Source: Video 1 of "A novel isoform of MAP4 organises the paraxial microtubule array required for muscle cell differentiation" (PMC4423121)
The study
The authors use C2C12 cells, a mouse myoblast line that can be induced to differentiate into muscle cells in culture, and examine how microtubules are arranged, grow and behave at different stages, and which proteins and motors influence this.

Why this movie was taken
It is part of the basic description of microtubule behaviour, here in a live C2C12 myoblast before differentiation is induced. The cell expresses tubulin fused to mEos2, a fluorescent protein that changes colour when lit with 406 nm light. Light is applied in bar-shaped regions laid across the microtubules, so that short stretches of them are marked. Left panel: converted mEos2-Tubulin alone. Middle: non-converted mEos2-Tubulin, showing the microtubule network. Right: merge, converted in magenta, non-converted in green. Images were deconvolved. The printed clock runs from 00:00 to 01:12, read here as min:s (no unit is printed), about 3 s per frame. Scale bar 10 µm.

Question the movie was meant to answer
What happens over time to marked stretches of microtubule in an undifferentiated myoblast, in position, shape and brightness?

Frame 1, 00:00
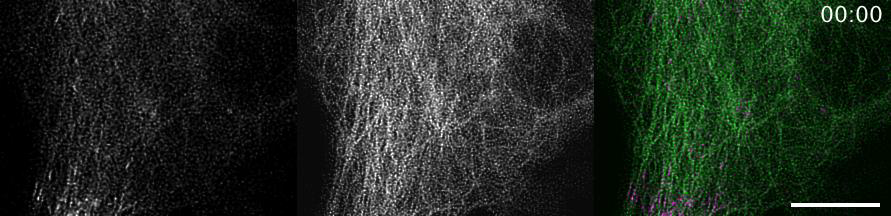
This myoblast's microtubules are polymers of α/β-tubulin that support the cell and serve as tracks for kinesins and dynein. From other work, plus ends switch between growth and shortening over seconds, while subunits inside the lattice largely stay put. A converted stretch therefore acts as a fixed mark on its polymer: it moves if motors slide or bend the microtubule, and vanishes if that microtubule depolymerizes past it. Tubulin converted while unpolymerized should diffuse away within seconds, leaving haze.

At this moment the non-converted mEos2-Tubulin shows a dense array of nearly parallel microtubules along one flank of the cell. A looser, crisscrossing mesh surrounds a dark oval, probably the nucleus, and extends into a broad lateral extension. Several filaments converge near the inner edge of the array, possibly at the centrosome, though no marker confirms this.

Converted tubulin is concentrated in short streaks aligned with the array, clustered at one end of it, with a few weaker ones elsewhere. In the close-up, only a few short segments rise above a speckled background, which may combine free converted tubulin with deconvolved noise. No complete bar crosses the middle of the array, so conversion there may not have happened yet. One frame cannot show movement or turnover.

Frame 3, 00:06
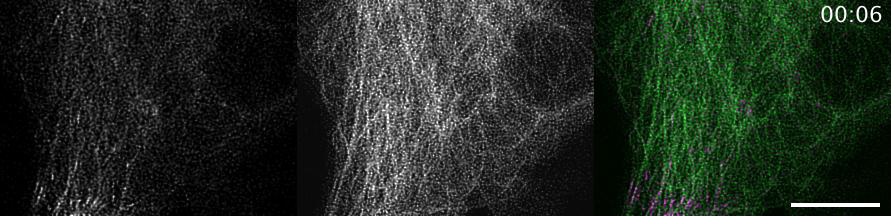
The myoblast's marked microtubules mostly stay in place over these 6 s. The converted streaks at the outer edge of the parallel array keep their position and alignment through successive frames, with no shared displacement beyond a fraction of a micrometre. These polymers therefore survive this interval without fast sliding, as expected if crosslinks and crowding in the bundle hold them. Slower transport could not be detected yet.

Nearby, the converted tubulin resolves into short, slanted streaks, but individual ones flicker, as do the weak specks mid-array, so I would not call this sliding or depolymerization. A small converted patch beside the point where filaments converge persists in every frame, making pure noise unlikely there; its identity remains unknown.

Non-converted mEos2-Tubulin shows the same overall array and mesh. Single filaments shift slightly, possibly by bending, but crossings are too dense to follow ends. No bar of converted tubulin spans the mid-array yet.

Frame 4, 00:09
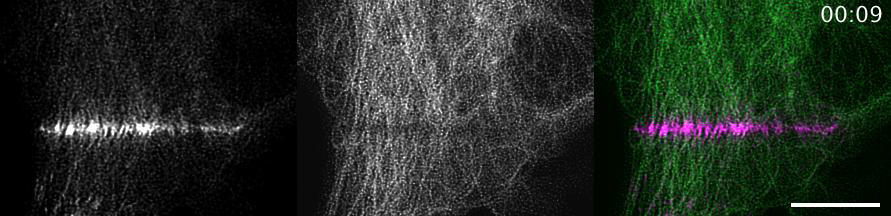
The microtubules now carry a fresh mark: between 00:06 and 00:09 the light converted mEos2-Tubulin in a bar about 1–1.5 µm wide, crossing the parallel array and reaching into the looser mesh. This sudden change is imposed by light, not tubulin assembly. It confirms that the mid-array had not yet been converted.

Most of the converted tubulin sits in polymer, because the bar breaks into short, slanted segments following the filaments. It is strongest where microtubules are densely bundled and thins out in the mesh. A matching faint gap in the non-converted network fits loss of unconverted mEos2 there, without implying cut microtubules.

Faint filaments flank the bar, probably converted by stray light; transport or incorporation of free converted dimers is possible, but one frame cannot tell. The older streaks look dimmer, though one near the outer edge keeps its position, so I would not infer depolymerization. This bar provides the starting position for judging sliding and turnover.

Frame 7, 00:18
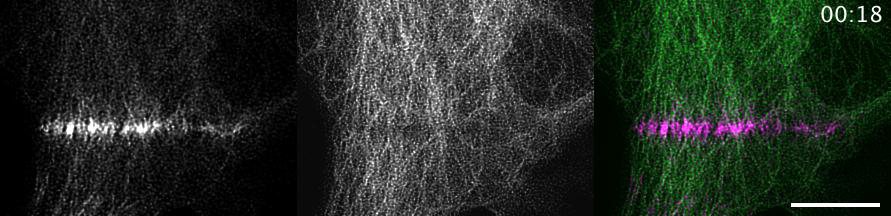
Most marked microtubules hold their place for these 9 s. The converted bar stays centred at the same level, its strongest clusters in the parallel array keep their spacing, and its brightness above background falls by only about 5%. If motors were carrying much of the array lengthwise, segments should have left the bar together; at roughly 1 µm/s, typical of fast motor transport, they would be several micrometres away. Most polymer here is therefore neither sliding fast nor lost, and slow drift remains unresolved.

A minority may be starting to move. By 00:18 a faint slanted streak reaches about 2 µm beyond the bar on the side level with the probable nucleus, and a few short ones fray out nearby. They still touch the bar, so sliding, bending and filaments entering focus cannot be separated yet. Within the bar, separate slanted segments merge or fade, leaving a small gap, probably because individual microtubules jiggle or shift by submicrometre amounts.

A faint converted filament on the opposite side stays in place throughout, making noise unlikely. The older outer-edge streak shifts sideways by about half a micrometre, then dims, consistent with bending or leaving focus.

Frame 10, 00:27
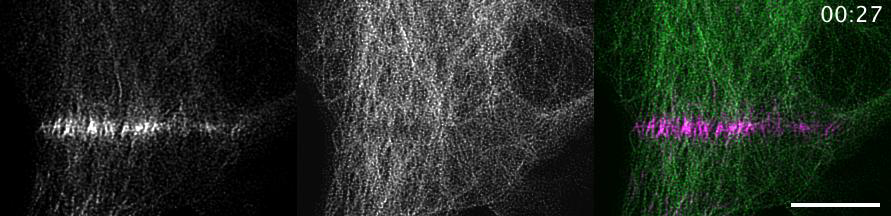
One marked microtubule segment now appears to travel along the array, while most of its neighbours stay in the bar. The faint converted streak that projected from the bar at 00:18, on the side level with the probable nucleus, separates from it. Its near end moves away by about 2 µm and its far end by about 3 µm, mostly in the first 6 s (roughly 0.3–0.5 µm/s), and by 00:27 it is slightly curved.

Sliding by a motor, kinesin or dynein, would carry a mark this way, and curvature could reflect pushing against a crowded network. Growth using free converted dimers should extend one end without moving the other, so it fits less well. Treadmilling or different filaments entering focus remain possible.

The bar keeps its level and main clusters but frays into slanted segments, probably from small, unequal filament shifts. Long-range movement therefore seems confined to a minority of microtubules.

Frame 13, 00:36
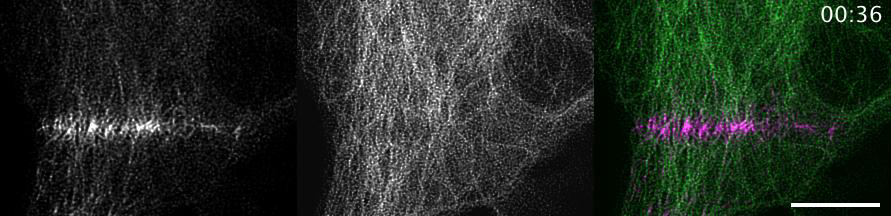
Most marked microtubules remain anchored in the array, and the segment that had been travelling now nearly stops. Its converted streak stays beside the bar and advances by less than about 1 µm in 9 s, compared with roughly 2 µm in the preceding interval. Such a run followed by a near-pause would suit a motor sliding a microtubule until it detaches or meets crosslinks or crowding. Treadmilling is harder to fit, though not excluded.

On the opposite side of the bar, a faint converted filament becomes clearer and reaches slightly farther out. Because it stays joined to the bar, I can't separate sliding from bending, refocusing or growth using converted dimers.

The main clusters keep their positions while the bar dims modestly and frays further. Toward the lateral extension, the weaker part thins to a few segments, one lying along the bar, probably a transverse microtubule. Local depolymerization could explain the losses, but so could bleaching or focus.

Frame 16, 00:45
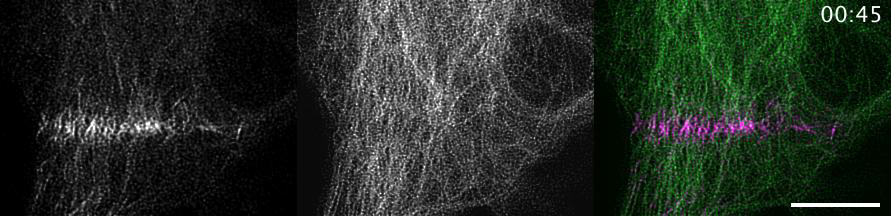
The parallel array still holds most of its marked microtubules in place, but two more begin to reach out of the bar, both on the side level with the probable nucleus. One, near the cell's outer edge, stays joined to the bar while its far end advances by about 1–1.5 µm over these 9 s. The other, a bent converted streak in the looser mesh, extends toward the nucleus by up to about 1 µm. Motors could be starting to pull or push them out; with near ends still at the bar, bending, refocusing and growth with converted dimers fit equally well.

The earlier traveller keeps its far end in place while its near end creeps by less than 1 µm, so its pause continues. Crosslinks or crowding could hold it, or its motor could have detached.

The bar sits at the same level, its strongest clusters keep their spacing, and its width barely changes, so there is no coordinated lengthwise transport. Toward the lateral extension, the end segment swings from slanted to nearly upright, as expected if sparse microtubules bend or are pushed more freely. The bar dims by about a tenth; depolymerization, dispersal and bleaching could all contribute.

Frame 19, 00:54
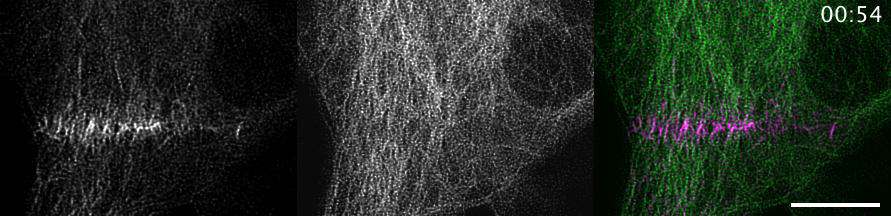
Two more marked microtubules now appear to slide out while most of their neighbours stay anchored. Near the cell's outer edge, the converted streak that had been reaching out of the bar advances its far end by about 2 µm. Its near end stays at the bar until 00:51, then draws away by about 2 µm by 00:54, leaving a separate straight mark about 2.5 µm long. In the looser mesh, the bent streak extends toward the probable nucleus between 00:45 and 00:51, then also separates, its brightest part having moved nearly 3 µm in 9 s.

Loss of the near end argues against simple extension with converted dimers and fits motor-driven sliding. Both marks exceed the bar's width, so overlapping filaments, refocusing or treadmilling remain possible. The first traveller makes no clear net advance, so microtubules seem to move independently, in short bursts.

The bar keeps its level, but not every cluster survives equally. One of its brightest, toward the outer edge, breaks into thin segments and loses about 40% of its signal, while another, farther in, hardly dims. Such unequal loss is hard to explain by bleaching alone and suggests local dispersal, depolymerization or focus change. In the mesh, the end segment persists while the transverse streak beside it fades.

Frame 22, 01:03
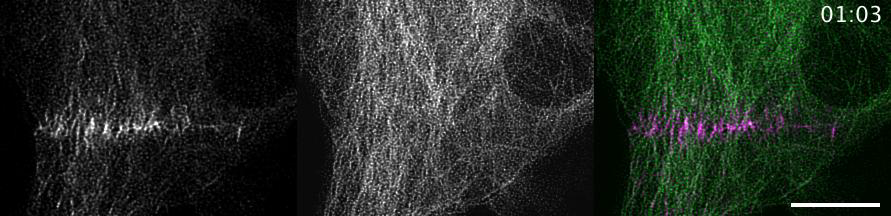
The two separated microtubules keep moving away from their anchored neighbours. The one near the cell's outer edge bends as it goes: its converted streak, straight at 00:54, is kinked by 01:00. Its far and near ends each advance by about 2 µm by 01:03, with half a micrometre or less in the last 3 s. Both ends shifting together, with the marked length nearly preserved, supports sliding by a motor, and the kink suggests that the microtubule is being pushed against resistance.

The faint streak that left the mesh appears another 4–5 µm farther along by 01:00, beside the probable nucleus (about 0.7 µm/s), and cannot be followed by 01:03. Its position advances in order through successive frames, but it is close to background, so its identity is less certain. The first traveller shifts by no more than about half a micrometre, so neighbouring microtubules still move independently.

Several of the bar's clusters hold position 54 s after conversion, but the one toward the outer edge that had broken up loses about half its remaining signal. Fine segments fray out, notably opposite the travellers. In the mesh, a thin transverse streak and the end segment persist, so those polymers have probably survived.

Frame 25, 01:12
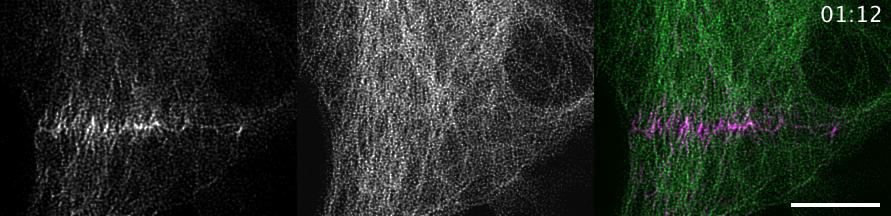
The parallel array still anchors many marked microtubules 63 s after conversion, but the mark is much weaker. The bar stays at the same level with several clusters in their original places, while its brightness above background is about half that at 00:09. One initially bright cluster, toward the outer edge, is down to about a fifth and no longer stands out. Most other clusters dim less, so bleaching alone does not explain the pattern; dispersal, depolymerization or focus change must contribute locally. The matching gap in the non-converted network has become shallower, as replacement or shifting of polymer would produce, though fluorophore recovery could too.

The second traveller dims but remains visible as a bent mark. Its near end creeps about 1 µm while its far end shows no clear advance, so it is probably stalling or being compressed against resistance, although overlap with another filament blurs its tip. The first traveller's streak stays at nearly the same place, continuing its pause.

In the mesh, the end segment is nearly upright until 01:09, then tilts by 01:12, probably by local bending or pushing. The transverse streak persists faintly. Overall, most marked polymer in this myoblast stays near its starting level over a minute, with probable sliding of a few microtubules; which motors act remains untested here.

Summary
This myoblast's microtubules form a dense, nearly parallel array beside a looser mesh around the probable nucleus. Converted mEos2-Tubulin within a lattice marks a fixed stretch of polymer, so displacement reports sliding or bending, and loss can report depolymerization.

Up to 00:06, only older converted streaks at one end of the array were visible, mostly stationary. By 00:09, light had marked a bar about 1.4 µm wide across the array and into the mesh. The bar and several of its clusters held their level and spacing until 01:12, perhaps because crosslinks and crowding restrain them. The bar frayed into slanted, wavy segments and lost about half its brightness; one initially bright cluster lost about four fifths.

Three segments apparently left, all on the side level with the probable nucleus. The first travelled 2–3 µm by 00:27, then nearly stopped. The second reached out from the bar from about 00:39, separated by 00:54, kinked by 01:00 and then stalled. The third, in the mesh, separated between 00:51 and 00:54 and probably ran along the nucleus until 01:00. Motors could drive such short runs.

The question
Over about a minute, most marked stretches stay in place while becoming ragged, bent and about half as bright; a few probably slide by micrometres at roughly 0.3–0.7 µm/s. Comparing 00:09 with 00:36, 00:54 and 01:12 shows the persistent, fraying bar clearly. The travellers are best seen at 00:18–00:27 and 00:45–01:03.

The answer is therefore partial: clear for overall position and shape, weaker for individual sliding and the cause of dimming. In the dense array, refocusing, overlap and treadmilling remain alternatives. Because clusters dim very unequally, bleaching alone is unlikely; the partial refilling of the matching gap in the non-converted network also fits some movement or turnover of polymer. The shares due to depolymerization, dispersal, bleaching and focus cannot be separated. One cell followed for 63 s after conversion gives no typical rates, and no motor was tested.

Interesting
1. All three probable travellers left on the same side of the bar. This could reflect biased microtubule polarity or motor activity, but three events could agree by chance. In cultured fly neurons, converted microtubules slide both ways, as expected if kinesin-1 slides antiparallel partners apart (PMC4739764). Confidence is low. Many marked segments could be tracked alongside EB-protein comets, which report plus-end direction, with kinesin-1 or dynein depleted.

2. The second traveller kinked while advancing, then stalled. It may have been pushed against crosslinks or neighbouring filaments, which could also explain the first traveller's pause. Bending is fairly convincing; its cause is uncertain. Faster imaging of sparsely labelled microtubules, with motors or crosslinking MAPs depleted, would test this.

3. Within the array, neighbouring clusters had different fates: one nearly vanished while others stayed. In the mesh, one mark left, another changed orientation, and a thin transverse streak persisted from about 00:36. Stability may therefore vary between individual microtubules as well as with bundling. Confidence is moderate for the unequal fates and low for their cause. Comparing displacement and mark lifetime across regions, with bleaching controls and post-fixation staining for acetylated or detyrosinated tubulin, would help.

